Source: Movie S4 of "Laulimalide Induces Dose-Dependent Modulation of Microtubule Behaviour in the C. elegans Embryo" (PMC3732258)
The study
The authors apply microtubule drugs (laulimalide, paclitaxel, nocodazole) at different doses to one-cell C. elegans embryos and film the acute effects on microtubules and the first mitotic division. The eggshell is made permeable by perm-1 or ptr-2 RNAi (which one was used here is not stated).

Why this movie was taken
It is the 100 nM laulimalide test, to be compared with control (5% DMSO) and other drug movies. A single embryo expresses GFP-beta-tubulin (green, microtubules and centrosomes) and mCherry-histone (red, chromatin). Drug was added on the coverslip around the pronuclear migration/centring stage; time zero is drug addition. Spinning disc confocal, 60x; the methods describe stacks of 5 planes, 2 µm apart, taken every 15 s and shown as maximum projections. The printed clock, read as min:s, runs from -00:34 to 11:30 over 57 frames, which averages about 13 s per frame. One panel; no scale bar is visible. In the paper's figures the posterior is to the right.

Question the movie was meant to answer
What, if anything, happens to microtubules, centrosomes, chromatin and cell division after 100 nM laulimalide is added, and how soon?

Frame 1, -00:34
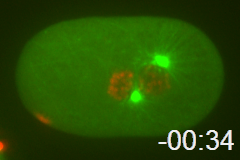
The one-cell C. elegans embryo is preparing its first mitosis, in which two sperm-derived centrosomes organise dynamic microtubules to move the pronuclei, build the spindle and place the cleavage plane. In untreated embryos, dynein pulling on astral microtubules brings the pronuclei together, then centres and rotates the complex onto the long axis. After nuclear envelope breakdown, the spindle forms and shifts posteriorly, so division is unequal. Laulimalide stabilises microtubules by binding β-tubulin at a site distinct from paclitaxel's, so adding it tests how far these steps depend on microtubule turnover.

The drug is not yet on, so this frame is the embryo's own baseline. The pronuclei have met, or nearly so, slightly posterior to mid-cell, with centring and rotation still to come: one centrosome sits in the groove between them, the other on the flank of the posterior, presumably paternal, pronucleus, and the line joining them runs obliquely across the long axis. Histone appears as separate clumps in both pronuclei, more strongly in the anterior one, so chromosomes are condensing in prophase. GFP-β-tubulin is concentrated at both centrosomes, and fine astral microtubules radiate from them, reaching toward the nearby cortex. Both pronuclei exclude cytoplasmic tubulin, so their envelopes are closed. No spindle has formed. The histone-positive body at the anterior cortex is probably a polar body, supporting the posterior-right orientation.

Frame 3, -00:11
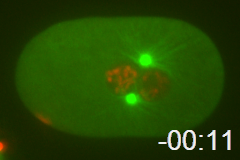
Still without drug, the embryo is finishing pronuclear meeting and setting both centrosomes into the groove between the pronuclei. The centrosome that sat on the flank of the posterior pronucleus has moved anteriorly into the groove, quickly at first and then more slowly, while its partner moved much less. The gap between the pronuclei has narrowed. Dynein on the nuclear envelopes, walking along astral microtubules, probably draws centrosomes and pronuclei together, though cytoplasmic or cortical pulling on the asters could contribute.

The line joining the centrosomes is now closer to perpendicular to the long axis, so rotation onto that axis has not begun. The pair of pronuclei has made little net anterior progress, so centring also lies ahead. Histone in the anterior pronucleus is resolving into thicker threads as condensation continues, and both nuclei still exclude cytoplasmic tubulin, so their envelopes remain closed. This shows working motility before laulimalide.

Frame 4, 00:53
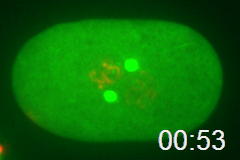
Within a minute of drug addition the embryo has lost most of its visible astral microtubules, yet the pronuclei have essentially reached mid-cell. The long fibres around the posterior-side centrosome have faded to short traces and an isolated filament near the posterior cortex, while both centrosomes keep concentrated tubulin. This is the opposite of a simple gain in polymer from a stabiliser; at this dose laulimalide may be lowering microtubule growth or number. Brightness settings also changed across the gap in filming, so the higher cytoplasmic signal cannot be read as released tubulin. In the study's DMSO embryo, however, asters stay visible through the same kind of jump, so display alone is unlikely to explain their loss here.

The complex moved anteriorly by roughly 4 µm, assuming an embryo about 50 µm long, and the centrosome axis turned slightly toward the long axis, so pulling forces acted for at least part of this interval. Chromosomes have thinned into distinct threads. Both pronuclei still hold slightly less tubulin than the cytoplasm, about 5% below it, compared with 10 to 15% before the drug. Their envelopes are therefore probably not yet fully open, although small tubulin spots lie among the anterior chromosomes.

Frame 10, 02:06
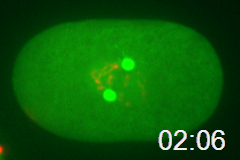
The embryo breaks down both pronuclear envelopes and enters prometaphase, but it builds no visible spindle. Tubulin stops being excluded from the pronuclei at about 01:18 to 01:30. It then floods in and overshoots, so by 02:06 it stands about 20% above nearby cytoplasm around the anterior chromosomes and about 10% above it around the posterior ones. In C. elegans mitotic embryos soluble tubulin is known to concentrate in the former nuclear space at breakdown, and in worm oocytes it does so even in nocodazole (PMC11222656). The smooth haze here is therefore probably mostly free tubulin, a local supply that the centrosomes are not turning into a spindle.

The complex is already near mid-cell, so the step that fails is rotation: the centrosomes keep nearly the same spacing and their axis stays steeply oblique. The last isolated filament near the posterior cortex is gone by about 01:18, leaving only short fibres beside the posterior-side centrosome. With so few long astral microtubules, dynein probably has little to pull on.

The chromosomes have shortened into more compact pieces, so the cell cycle is still advancing. The posterior set has moved anteriorly by roughly 2 µm toward the space between the centrosomes. Short microtubules may be drawing it in, though collapse of the opened pronucleus could also contribute.

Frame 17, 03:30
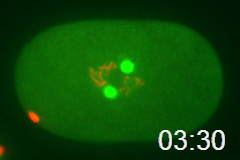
The embryo is starting to gather its chromosomes but still has no bipolar spindle: the centrosomes creep closer instead of separating. Their spacing falls steadily by about 15%, a little over 1 µm, and their axis keeps its oblique angle, so rotation remains stalled. Weak cortical pulling on sparse asters, together with inward pulling through short centrosome-to-chromosome microtubules, would probably produce this, though collapse of the former pronuclei could also draw the centrosomes together.

The posterior chromosomes move from a spread arc into a compact group near the centrosomes, most noticeably by about 02:42. The anterior set mostly stays put as a curved row of short rods, so the two parental sets have not merged into one plate. Tubulin remains 10 to 20% above cytoplasmic level around both chromosome sets. The space between them looks darker only by comparison, being still slightly richer in tubulin than the cytoplasm. Both envelopes therefore remain open, yet this local tubulin shows no fibres joining the centrosomes.

Only a faint tubulin fringe surrounds the posterior-side centrosome. The dimmer cytoplasm at 03:30 coincides with the polar body coming abruptly into focus, so it is not evidence of tubulin loss.

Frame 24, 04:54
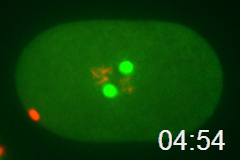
The embryo is drawing both parental chromosome sets in toward its centrosomes, but it still builds no bipolar spindle. The anterior set, which had stayed put, collapses from a wide arc into a tight tangle, mostly between 03:54 and 04:18. Over the same period the outlying posterior chromosomes move about 2 µm anteriorly to join their group, and movement then slows. The space between the sets shrinks as the chromosomes close in, while tubulin stays about 20% above cytoplasmic level around both, so the pool concentrated at envelope breakdown has not dispersed. Short centrosomal microtubules could be pulling on the chromosomes, but shrinkage of the former nuclear spaces would look similar.

The centrosomes approach by only about another 7%, and their axis stays steeply oblique, so nothing is separating or rotating them effectively. The two sets remain on opposite sides of the centrosome axis, with no metaphase plate, no tubulin-rich spindle between the poles and no anaphase. Centrosomes still concentrate tubulin, which suggests that the visible defect lies in extending microtubules rather than in recruiting tubulin.

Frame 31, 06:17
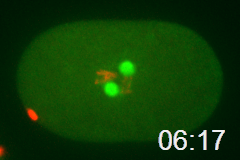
The embryo remains in a prometaphase-like state, pulling its chromosomes and centrosomes closer together without forming a bipolar spindle. The centrosomes converge by about another 10%, mostly between 05:06 and 05:53, then hold their spacing on the same oblique axis. Over much the same period the anterior chromosomes tighten and move roughly 1 µm toward the centrosomes. The posterior chromosomes gather into a narrow band beside the opposite side of the centrosome pair. Inward pulling by short centrosome-to-chromosome microtubules could produce this coordinated movement, but these are not resolved. In the study's nocodazole-treated embryo, where microtubules are destabilised, the centrosomes also drift together, so losing the outward pull of asters and spindle may matter as much.

The two parental sets still do not merge into one metaphase plate, and no sister separation is visible. The envelopes opened at about 01:18 to 01:30, so this mitosis has lasted almost five minutes. In other work, untreated embryos need about four minutes from breakdown to the start of cytokinesis (PMC11022077). Poorly attached kinetochores may be sustaining a spindle-checkpoint delay, but this movie does not test that. The centrosomes retain concentrated tubulin, with slightly softer edges that could reflect focus.

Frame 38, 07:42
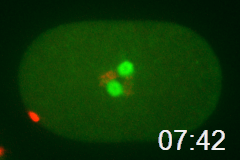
The embryo stays in a prolonged prometaphase-like mitosis, and its chromosomes and centrosomes close up once more. Centrosome spacing falls by about 10% in a single step between 07:17 and 07:30, as the anterior-side centrosome and the anterior chromosomes move together by roughly half a micrometre; the axis tips slightly further from the long axis. Residual inward pulling, weak outward force or a small tilt of the complex could explain this.

The anterior rods merge into one rounder, dimmer mass. Its area shrinks slightly rather than swelling, so the chromosomes are probably crowding together rather than decondensing, although a small focus shift could also soften them. The posterior set keeps its narrow band. The two sets still flank the centrosome pair, with no sister separation, nuclei or furrow, more than six minutes after the envelopes opened.

The centrosomes slowly enlarge and show dimmer centres. Their signal was too bright to show internal structure until about 06:41, so the hollow form may be older. In the study's DMSO embryo the posterior centrosome is already hollow before the chromosomes form a plate, so this look does not by itself mark mitotic exit. It probably reflects a tubulin-rich outer layer of pericentriolar material.

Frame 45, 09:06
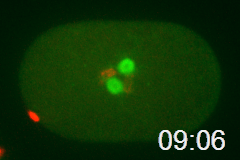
The embryo holds its stalled, spindle-less state rather than visibly rebuilding nuclei. The anterior chromosomes stay packed in a small arched mass draped along the anterior-side centrosome, and the posterior set remains a faint band that still shows short thread-like pieces at 08:54. Neither mass swells or encloses a growing clear interior, as decondensing chromatin in new nuclei would. The two parental sets still flank the centrosomes, and no sister separation is visible. An exit from mitosis that leaves chromatin compact cannot be ruled out, but nothing here demonstrates it.

The centrosomes stop converging and hold their spacing and oblique axis, while the whole complex drifts sideways by about half a micrometre. They keep enlarging by a few percent, which suggests that pericentriolar material is still being maintained or added rather than dismantled. A thin tubulin fringe surrounds both, so short microtubules probably persist, and a few tiny tubulin spots lie in the cytoplasm, perhaps short free microtubules. Long asters do not regrow. The cortex remains smooth with no furrow; without a spindle midzone and with only sparse asters, the cues that position cytokinesis are probably weak, and a cell still in mitosis would not furrow at all.

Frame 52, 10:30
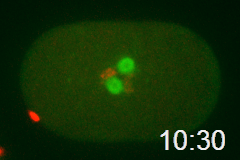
The embryo remains stalled: its chromatin stays in two compact masses, and it neither forms nuclei nor divides. The anterior set looks granular, but its area is unchanged and the signal is fading, so the graininess is weak evidence for any change in the chromatin. The posterior set remains faint and patchy. No expanding, tubulin-excluding nuclei appear about nine minutes after the envelopes opened.

The centrosomes hold their spacing and oblique axis, stay round and rich in tubulin, and are still slowly enlarging. In untreated embryos the phosphatase PP2A and cortical pulling through microtubules dismantle the pericentriolar material as mitosis ends, and removing the pulling force alone slows this only modestly (PMC5829501). Weak pulling may therefore help keep these centrosomes intact, but their continued growth fits better with an embryo that has not completed mitotic exit.

A thin fringe of short tubulin fibres persists around both centrosomes and a few small spots remain in the cytoplasm. Long asters do not recover, the unsegregated parental sets still flank the centrosomes, and the cortex forms no furrow, so the defect persists over ten minutes after drug addition.

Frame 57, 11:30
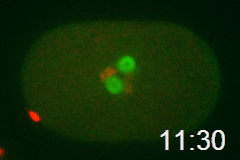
The embryo stays arrested in organisation to the end of the movie, with no return of long asters and no division. The posterior-side centrosome looks slightly more hollow, its tubulin forming a clearer ring around a darker centre, while its partner stays more evenly filled. Both are still enlarging slightly and neither fragments, so no disassembly of pericentriolar material is visible. Their spacing opens by at most a few percent, too little to count as spindle elongation. Short tubulin fringes remain around both.

The anterior chromatin remains a compact granular mass and the posterior set faint, still flanking the centrosomes, with no clear nuclei. The cortex shows no furrow, as expected if sparse asters and a missing midzone supply little positioning signal, or if mitosis has not ended.

Overall, visible asters declined within a minute of drug addition, and failed rotation, spindle assembly and segregation followed, although the envelopes opened and tubulin entered the nuclear spaces. Tubulin stayed at centrosomes, so laulimalide at this dose probably limits microtubule growth or number, although a single embryo cannot separate those. Compact chromatin and growing centrosomes favour a prolonged mitosis, but no cell-cycle marker settles whether the embryo left it.

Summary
In the one-cell C. elegans embryo, two centrosomes normally use dynamic microtubules to centre and rotate the pronuclei, build a spindle and position the furrow. Before laulimalide (-00:34 to -00:11), this embryo had visible asters, meeting pronuclei and condensing chromosomes. By 00:53 most astral fibres had faded, although the pronuclei had reached mid-cell. At about 01:18 to 01:30 the pronuclear envelopes opened, and by 02:06 tubulin had risen 10 to 20% above cytoplasmic level around the chromosomes, but rotation stalled.

From 02:06 to about 09:06 the centrosomes converged by over a third instead of separating, and the maternal and paternal chromosomes gathered on opposite sides of them. Short, unresolved microtubules, shrinkage of the nuclear spaces or loss of outward pulling could each contribute. No metaphase plate, bipolar spindle or sister separation appeared. To 11:30 the chromosomes stayed in two compact masses, and the embryo formed no nuclei, long asters or furrow, while its centrosomes kept enlarging and stayed tubulin-rich.

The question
After 100 nM laulimalide, this embryo loses most visible astral microtubules within a minute (-00:34 and -00:11 versus 00:53), then fails to complete rotation, assemble a spindle, segregate chromosomes or divide. Its centrosomes keep concentrated tubulin but move together (02:06 to 09:06). Its chromosomes condense and gather without forming one plate (04:54), and the anterior ones crowd into a rounder mass (07:42 onward).

The study's other single embryos help. The DMSO embryo keeps its asters, separates its sisters by about 05:26 and furrows by 07:51. The 100 nM nocodazole embryo also draws its centrosomes together, but its centrosomal tubulin shrinks, unlike here. The 50 nM laulimalide embryo builds a weak spindle along the long axis whose poles later move apart. The 1 µM laulimalide embryo shows large tubulin aggregates by about 01:09. So 100 nM resembles microtubule loss more than excess polymer. Reduced microtubule growth or number is probable, but one embryo per condition cannot tell which, and fine fibres may be hidden.

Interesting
1. The centrosomes widen by about a fifth between 06:41 and 11:30, and stay tubulin-rich without long asters. Dense short stabilised microtubules or tubulin held in pericentriolar material could explain this; nocodazole's weaker centrosomes favour the first. The growth is clear; the cause is a guess. Film SPD-5 and EBP-2 reporters at both drugs' doses.

2. About ten minutes after envelope breakdown, chromatin is still compact and centrosomes are still growing, so the embryo may be held in mitosis. Hollow centrosomes do not show exit, because the DMSO embryo has one before its chromosomes form a plate. Confidence is moderate, because the histone signal is fading. Film an envelope marker and a cyclin B reporter, with and without MDF-1 or MDF-2 depletion.

3. Tubulin enters and concentrates in both nuclear spaces by 02:06, yet no spindle forms. The entry is clear and matches soluble tubulin enrichment reported in other C. elegans work (PMC11222656), so tubulin supply near chromosomes is probably not limiting. Photobleach this pool to test whether it is free tubulin or short polymer.

4. The parental chromosome sets never merge, and the centrosomes converge between them. Confidence in short-microtubule pulling is low, since centrosomes also converge in nocodazole. Image kinetochores and short microtubules at higher resolution across doses.

